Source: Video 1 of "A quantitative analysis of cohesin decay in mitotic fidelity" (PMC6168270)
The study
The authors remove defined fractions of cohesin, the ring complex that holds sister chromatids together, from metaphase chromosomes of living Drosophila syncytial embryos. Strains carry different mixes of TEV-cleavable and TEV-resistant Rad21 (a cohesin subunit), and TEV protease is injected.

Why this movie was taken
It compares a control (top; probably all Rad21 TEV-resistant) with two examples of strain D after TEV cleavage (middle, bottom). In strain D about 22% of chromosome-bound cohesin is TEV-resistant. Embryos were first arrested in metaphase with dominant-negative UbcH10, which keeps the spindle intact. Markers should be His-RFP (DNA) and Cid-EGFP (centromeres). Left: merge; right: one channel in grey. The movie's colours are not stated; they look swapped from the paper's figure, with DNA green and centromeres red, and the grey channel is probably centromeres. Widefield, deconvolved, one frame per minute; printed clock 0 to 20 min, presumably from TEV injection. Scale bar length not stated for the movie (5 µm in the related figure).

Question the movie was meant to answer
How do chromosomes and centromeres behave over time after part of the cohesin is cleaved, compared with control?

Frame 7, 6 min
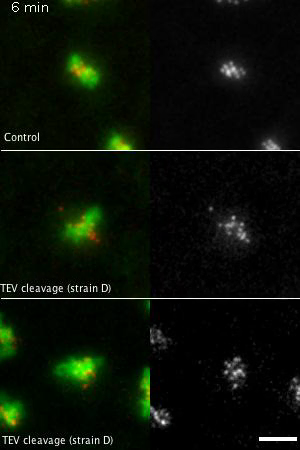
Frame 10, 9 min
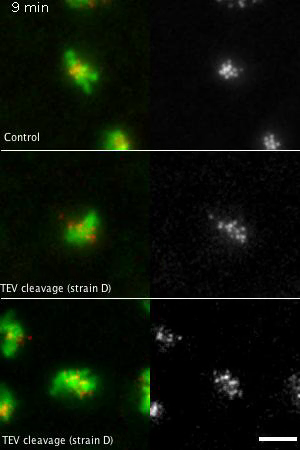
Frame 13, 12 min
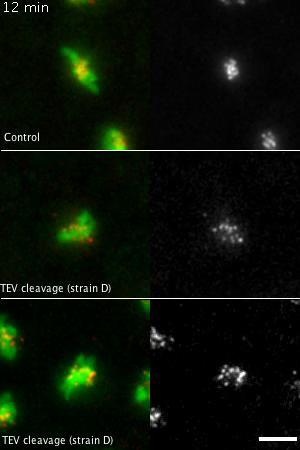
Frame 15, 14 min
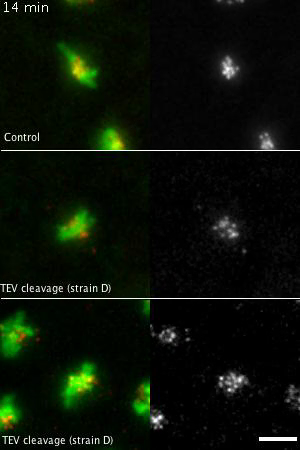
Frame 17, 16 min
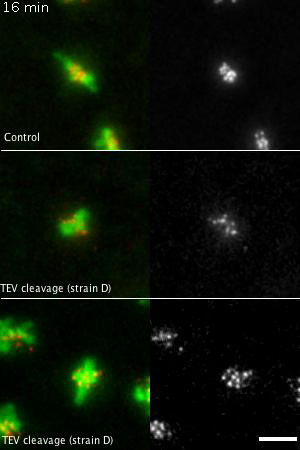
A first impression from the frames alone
Usually only one centromere at a time stands clear per side, with little visible histone. Seen: despite 20 min of sustained pulling, the clearly detached signals are mostly single dots, one per side (middle nucleus at 5, 14, 15 and 19 min; lower-embryo neighbour at 9, 14 and 16-18 min), and they carry almost no visible histone. The other centromeres stay over the main DNA. Known: the Drosophila fourth chromosome is tiny, so it offers little chromatin for cohesin and little arm drag. Inference: partial cleavage may not weaken all chromosomes equally; the smallest may fall below the cohesion limit first, making the apparent threshold chromosome-specific. Stretched pericentromeric chromatin from a large chromosome is the main alternative.

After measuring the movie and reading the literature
Lone centromeres swing clear; their chromosome is unknown
In one of three strain D nuclei followed after about four fifths of the cohesin was cut, single centromere dots swung clear of the chromosomes on opposite sides; the paper already says the tiny fourth chromosome sometimes detaches, but the dots carry less histone than expected for it and their identity was not tested.

Which chromosome the outlying centromeres belong to cannot be tested here: there is no chromosome-specific label. The one proxy, histone content, came out against an intact, compact fourth chromatid.

Cohesin holds sister chromatids together against the spindle. The reader noticed that after most of it is cut, usually one centromere per side stands clear of the DNA with little histone, and proposed that the tiny fourth chromosome gives way first.

The pattern is clear in one of three strain D nuclei, weak in another, not clear in the third, and absent from the one control nucleus (0 spots in 21 frames). In the clear nucleus all 16 frames from 5 min on have an outlying spot and 15 of 16 have at most one per side, though some sit under 1 um from the DNA edge. In the four frames named by the reader with both sides occupied, the spots are 7-8 um apart on a line nearly perpendicular to the plate. That is the geometry of sisters drawn to opposite poles; sisterhood itself is inferred.

Histone at the 14 clearest spots is about 0.09-0.16% of the nuclear signal, above empty positions (0.00 +/- 0.04%) but below a simulated fourth chromatid (0.28% diffuse, 0.46% compact). Over five assumed display curves at most 1 of 14 spots reaches the compact value; the diffuse one is reached by 9-13 of 14 only if the display suppresses dim signal. No thread to the mass is seen, but a thin one was not excluded.

The paper already holds the idea. Its text says chromosome 4 occasionally detaches in strain D because its small size gives it less cohesin, 'not depicted'; a small free DNA dot is nonetheless present in Fig. 2B. Misplaced, oscillating centromeres are the stated point of Video 1, and most strain D plates have only 0-2 Mad2-positive kinetochores.

The published panels disagree on identity. Chromosome 2 and 3 pericentromeres separate at most about 2.2 um against about 5.8 um for all centromeres, favouring other chromosomes. Fig. 3A shows more free centromeres on one side than chromosome 4 can supply, favouring stretch in larger ones. I put stretch at about 50% and the fourth chromosome at 45%. The nearest other work opened reports uncoordinated cohesion loss in human metaphase arrest.

Overall: a real pattern in one nucleus, an explanation already in the source text, and an identity that this movie leaves open.

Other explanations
1) Fourth-chromosome sisters, about 45%, almost level. FOR: paper's text says chromosome 4 occasionally detaches in strain D; Fig. 2B, strain D, 20 min shows one small free DNA dot (identity is my inference); at most two spots per side fits two homologues; all-centromere distances run to about 5.8 um but chr 2/3 pericentromeres only to about 2.2 um. AGAINST: histone too low for a compact chromatid at every gamma tried; compatible with a diffuse one in most spots only if display gamma exceeds 1; Fig. 3A counts; the dot in Fig. 2B carries visible histone, unlike these spots. Deconvolution and out-of-focus light could bias the histone measure.
2) Noise, Cid aggregates or bleed-through, about 5%. AGAINST: 16 of 16 frames, mostly centromere-like brightness (relative 0.4-1.1), on the axis, none in control.
3) Disjunction of large chromosomes: not seen in this nucleus, whose DNA mass stays compact.
Few affected kinetochores per plate is itself expected: Fig. 4E shows most strain D plates with 0-2 Mad2-positive kinetochores at 10 min. That is consistent with any of these, or with random weak attachments.

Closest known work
PMC6168270 (opened, source): same strain, movie and chromosome-4 explanation; it does not assign the spots in Video 1. PMC3149067 (opened in passages): a subset of chromosomes loses cohesion first in long human metaphase arrest, with susceptibility suggested to depend on cohesin at individual centromeres; different cells, no cleavage, no chromosome identity. PMC2258333 (opened by keyword): original TEV-Rad21 flies, no mention of chromosome 4 found. PMC11666783 (search abstract only): low cohesion biases acrocentric chromosomes in mammalian meiosis. Left as new: only the geometry and histone estimate for one nucleus.

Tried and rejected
Low-threshold peak detection gave mostly noise in strain D panels; replaced by a relative threshold. Raw green excess could be chroma bleed, so luma minus scaled grey was used. Bleed calibration in the lower panel failed (slope 0.003), so two slopes are reported; the measured 0.25 may be too low because of noise, which would make true histone lower still. Histone test validated by injection and null positions and repeated under five display gammas, which is why the fourth-chromosome probability was lowered from 50 to 45%. Video 2 has no centromere marker.

